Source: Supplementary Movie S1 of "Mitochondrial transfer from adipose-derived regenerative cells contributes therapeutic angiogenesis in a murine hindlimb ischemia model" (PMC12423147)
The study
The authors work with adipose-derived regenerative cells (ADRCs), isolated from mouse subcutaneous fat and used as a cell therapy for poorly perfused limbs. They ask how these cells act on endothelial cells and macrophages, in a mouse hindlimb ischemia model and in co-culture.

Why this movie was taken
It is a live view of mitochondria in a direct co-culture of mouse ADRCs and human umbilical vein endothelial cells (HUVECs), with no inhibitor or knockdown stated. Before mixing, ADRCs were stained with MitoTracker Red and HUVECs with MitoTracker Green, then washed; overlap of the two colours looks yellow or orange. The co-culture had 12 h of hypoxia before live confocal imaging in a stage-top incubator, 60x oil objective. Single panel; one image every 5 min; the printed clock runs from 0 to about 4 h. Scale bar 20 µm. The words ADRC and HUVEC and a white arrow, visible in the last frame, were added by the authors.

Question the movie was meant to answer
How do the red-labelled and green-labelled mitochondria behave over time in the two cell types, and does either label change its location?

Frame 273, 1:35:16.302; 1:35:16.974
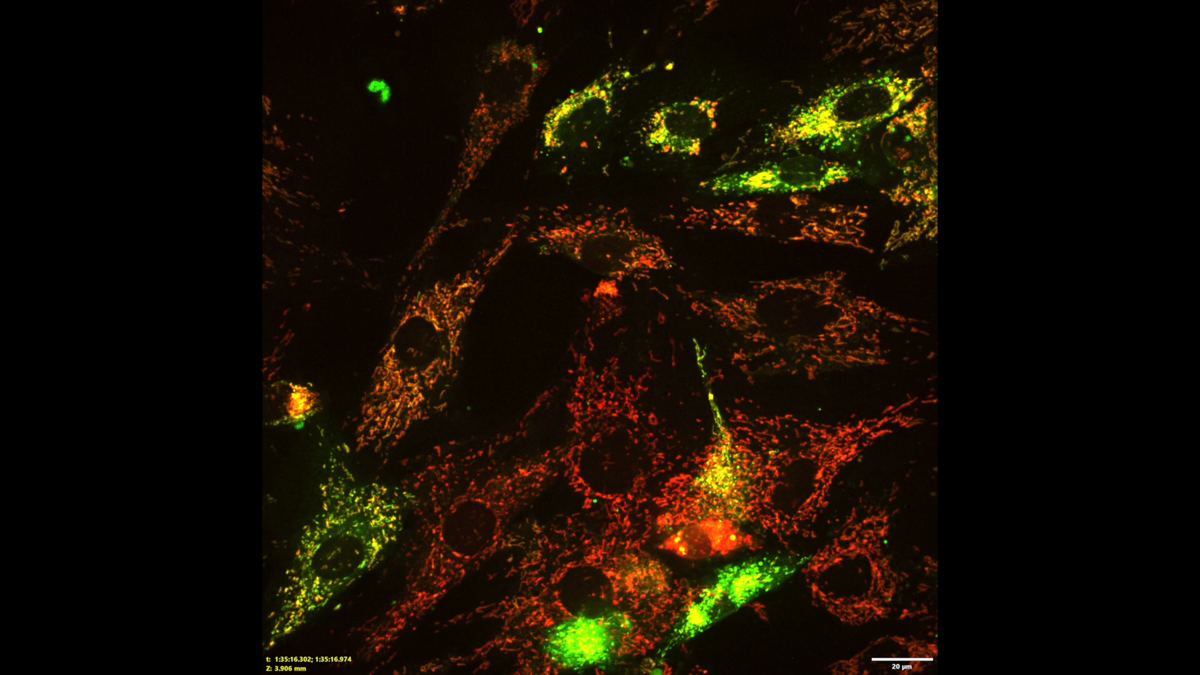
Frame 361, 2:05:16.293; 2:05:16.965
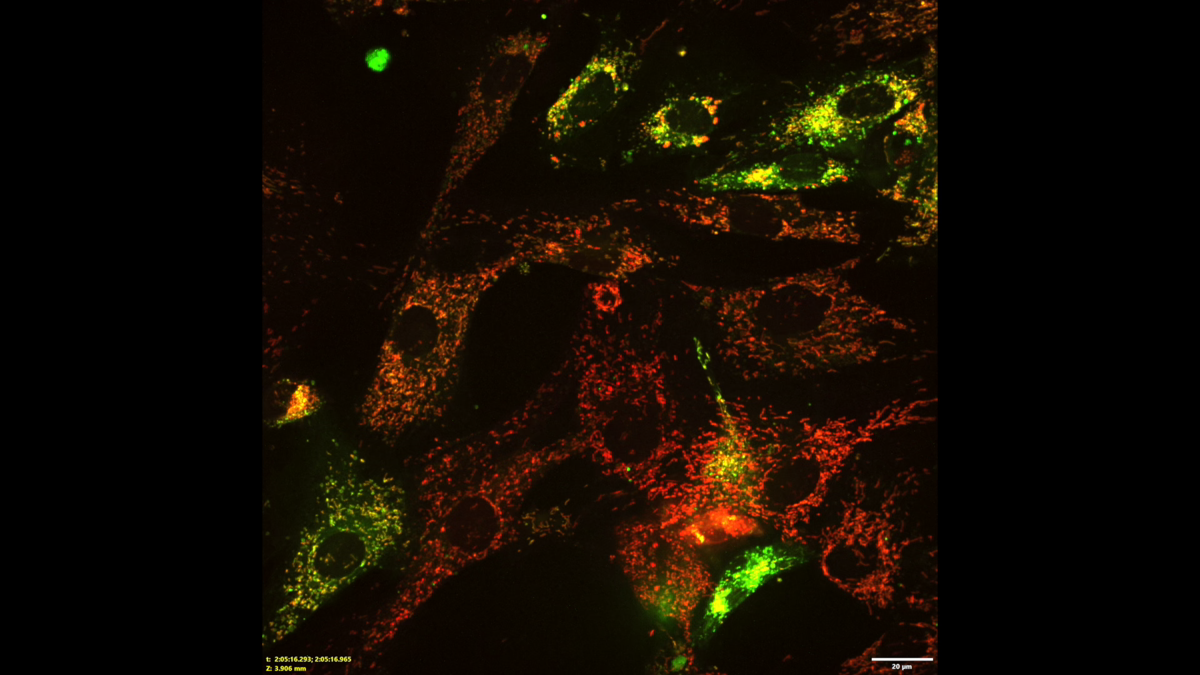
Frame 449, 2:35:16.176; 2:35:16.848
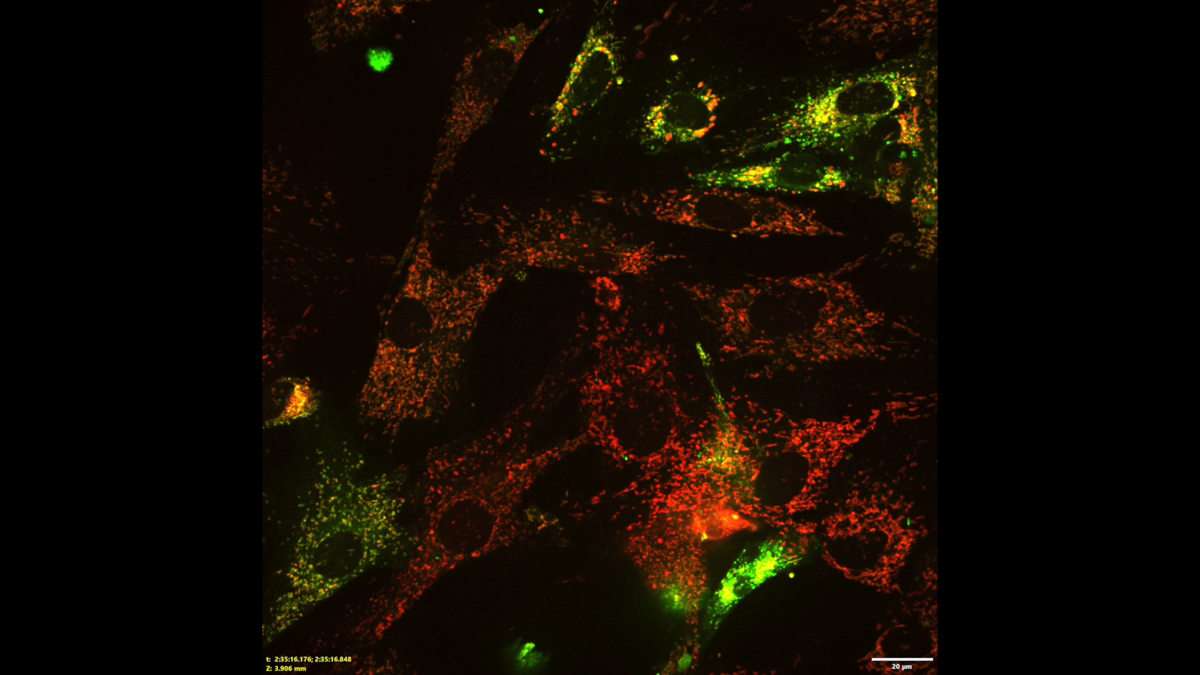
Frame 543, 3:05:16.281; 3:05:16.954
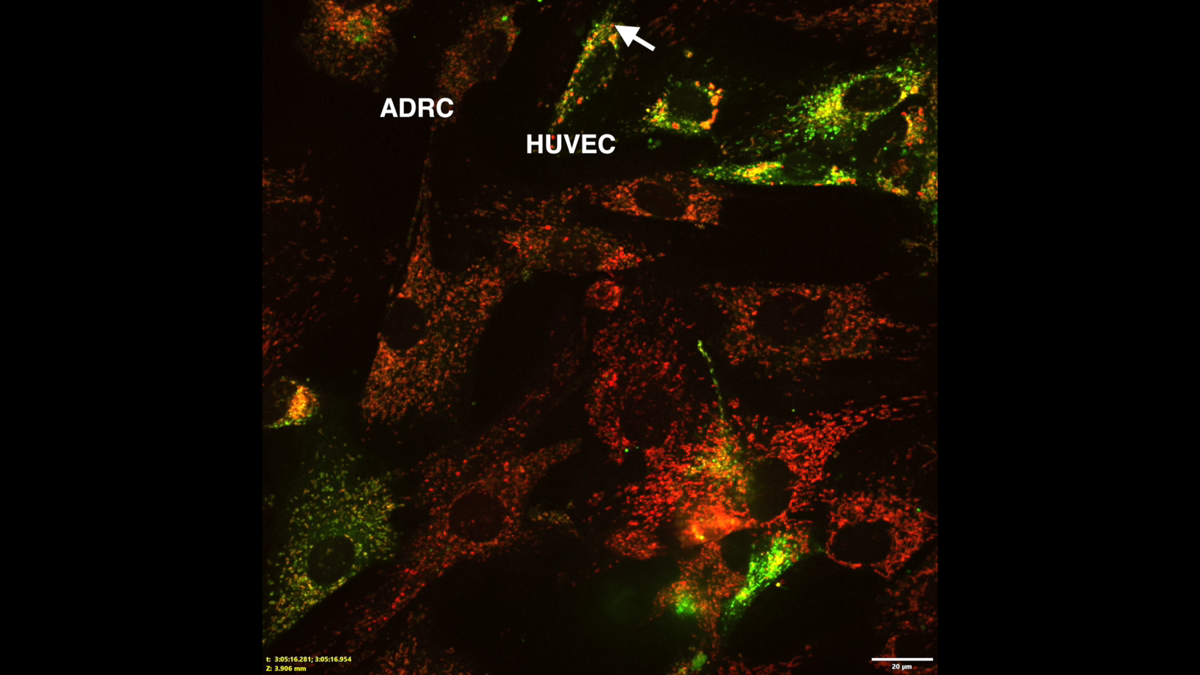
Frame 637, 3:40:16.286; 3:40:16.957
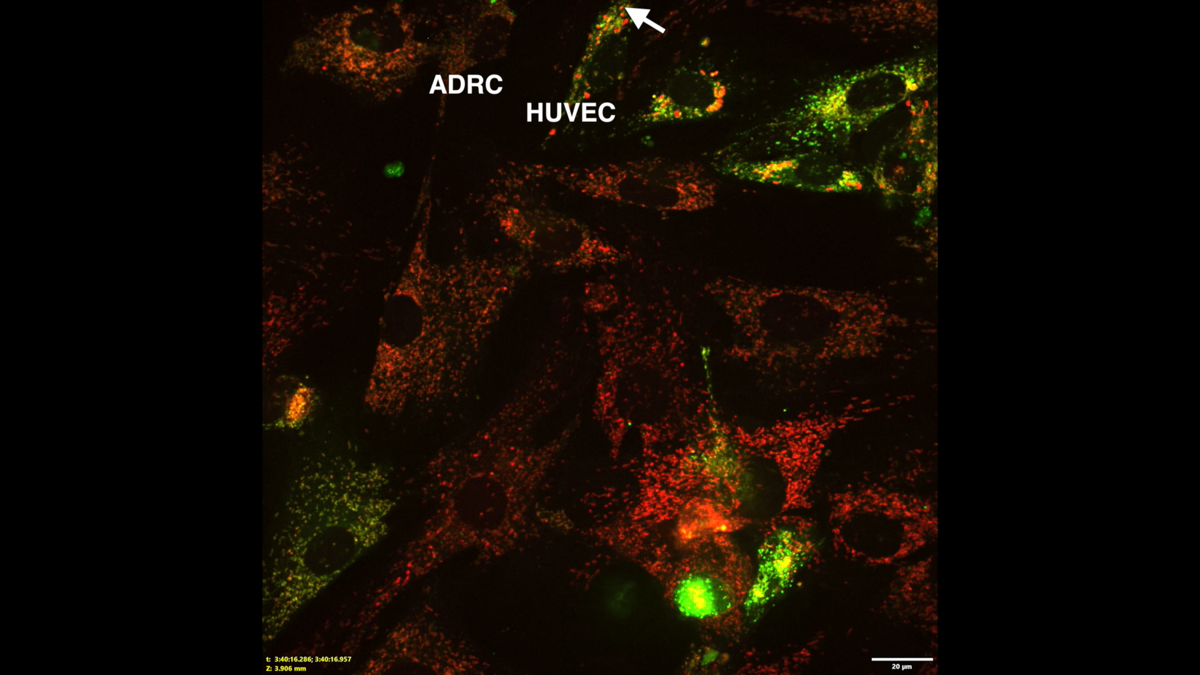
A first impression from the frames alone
Rounded Red-rich bodies build up in two neighbouring HUVECs but not in an isolated one. Frames: compact Red-rich bodies beside the nucleus become more prominent after about 1:35, most clearly as a mass on one side of the neighbour's nucleus. An isolated Green-rich HUVEC in the same dish shows no such build-up. They stay distinct from the Green-rich network instead of blending with it. Inference: they could be acquired mitochondria kept apart or sent for degradation, or dye collecting in lysosomes. Fading Green could exaggerate the change, but the isolated HUVEC also fades without gaining Red bodies.

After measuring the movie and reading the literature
Red bodies outlast fading green in one cell
In one of five blood-vessel cells grown with fat-derived cells, compact bodies that were bright in both dyes at the start keep their red dye for four hours while their green fades, so red bodies seem to build up although the cell's total red signal falls by about half.

The first reader saw red bodies gather beside the nuclei of two HUVECs but not in an isolated one. The bodies are there; net build-up of Red is not. The tests that would name them (lysosome or LC3 marker, mouse-specific marker, HUVEC-only and low-light controls) do not exist in this movie, so mechanism stays open.

There are 49 distinct images and five HUVECs in one field. At the start all five carry both dyes, and green debris shows that bleed-through is too small to explain it. Red in a HUVEC is therefore not by itself a newly arrived mitochondrion.

Over four hours total Red falls in all five cells, by 32 to 79%. Bodies redder than the rest of their cell come to hold 0.46 of the Red in the neighbour, 0.34 in the labelled HUVEC and 0.53 in a lower-right HUVEC not mentioned by the reader, but 0.12 or less in the isolated and upper-right cells. Tracking backwards, five of seven red bodies in the neighbour were already present within the first 20 minutes, against 20% for random starts; their Red stays near 235 while Green falls from 195 to 111. So in that cell the bodies are mostly unmasked, not newly made.

That is shown in one of five cells. In the labelled HUVEC none of ten bodies could be traced, though tracking there was weak for any start. Several measurements go against a simple reading: Red rose in the first 20 minutes in four of five cells; the neighbour's Red rises a few per cent late; clumping appears only in the last steps and only at high thresholds; and Red is clipped in the brightest cores. The isolated cell's overall Red/Green shifts as much as the neighbour's, so uneven fading is part of the story.

Closeness to ADRCs does not sort the cells: the isolated one lies 4 µm from ADRC-like pixels, the neighbour 11.5 µm.

My best explanation is retention of bound Red dye in some pre-existing, perhaps damaged or autophagic, mitochondria, while Green and the network fade. Acquired mouse mitochondria kept apart remain possible; the paper's mtDNA and COX IV data support some transfer. Macrophage Movie S3 has similar puncta, S2 does not.

The paper presents the overlap as transfer and colocalisation and does not describe the bodies in what I examined. Dye moving without mitochondria and segregated or degradative donor bodies are published. This is a small new case of known behaviour and a caution about reading Movie S1.

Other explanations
(a) ADRC mitochondria acquired before imaging and kept apart: about 20%. For: mouse mtDNA and rodent COX IV in sorted HUVECs (Fig 2D,E); segregated donor mitochondria are published. Against: the tracked bodies begin with high Green, like host mitochondria.
(b) Acquisition during the movie: about 10%. For: late Red rise of a few per cent in the neighbour, more Red-rich blobs, untracked blobs in the labelled HUVEC. Against: no net gain in 5 of 5 over 4 h; the neighbour's mitochondria are at least 11.5 µm from ADRC-like pixels until 180 min. Single entries were not tracked.
(c) Bleaching alone: about 15% as a full account. For: whole-box R/G rises 0.93 -> 1.46 in the isolated cell, as much as the neighbour's 1.07 -> 1.38. Against: only some bodies hold near-clipped Red; the isolated cell keeps 16 of 849 bright px.
(d) Photodamage, rounding and fragmentation of host mitochondria under illumination: about 35%, overlapping the best explanation. Untested.
(e) Overlay in a shrinking cell (labelled px 2257 -> 1529): about 15%. Against: Green thins in the same pixels.
(f) Closeness to ADRCs: not supported, n = 5. Nearest ADRC-like pixel at 0 min: isolated 4.1 µm, neighbour 11.5, labelled 1.5, lower-right 2.0, upper-right 0.7. The upper-right is closest and hardly has bodies; the neighbour is farthest and has most. The 'isolated' cell is not isolated from ADRCs.
Shares overlap and do not sum to 100.

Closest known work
Nearest in form, PMC13340441 (opened, passages): donor mitochondria gather in lysosomes or large 'mitochondrial degradation bodies'; its introduction says transferred mitochondria are often small, round, segregated and sometimes perinuclear. Differs: genetic labels, EM, import-defective cells.
Nearest for the dye, PMC10917768 (opened, passages): MitoTracker Red passes between cells far more than mitochondria-targeted protein, even from red blood cells. Differs: rates, no fate over time.
PMC13030966 (opened, passages): CMXRos moves from astrocytes or their medium to neurons without GFP-labelled mitochondria. Differs: cells; no Red/Green divergence.
PMC10042539 (opened, passages): transferred macrophage mitochondria stay distinct for ~15 h, depolarised, 57% outside LysoTracker. Differs: genetic labels, donor origin proven.
PMC7330858 (opened, passages): MSC to ocular cells; lysosomal or exocytic fate. Differs: genetic label.
PMC5867146 (search abstract only): MitoTracker Red is a P-glycoprotein substrate.
LEFT AS NEW: only that, in one HUVEC, tracked double-labelled bodies keep Red and lose Green over 3-4 h while the network fades, and that cells in one field differ in this without order by distance to ADRCs.

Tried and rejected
Absolute Red-rich counts (R>150, R>1.5G) rose in the neighbour, 115 at 60 min -> 341 at 240, but reward Green loss; replaced by Red-only sums and areas. Compactness of Red (opening) stayed flat in the neighbour (0.48 -> 0.51) and fell in the isolated cell (0.28 -> 0.17): persistence, not growth. Clumping as a main claim: withdrawn, since it fails at lower thresholds and is smaller than frame 1 until the last steps. Back-tracking worked only in the neighbour; it cannot decide the other four cells, where random starts also rarely trace back (0-7%), so failure there is not evidence of new bodies. Macrophages: S3 R/G 1.14 -> 1.90 while Red-rich area falls 6473 -> 2478 px; S2 R/G falls 2.93 -> 1.77, against a general rule. Display rescaling: background steady, Red 13-14, Green 8-6. Spliced frames: only the expected repeats. Distance to ADRCs: measured, no order in 5 cells.

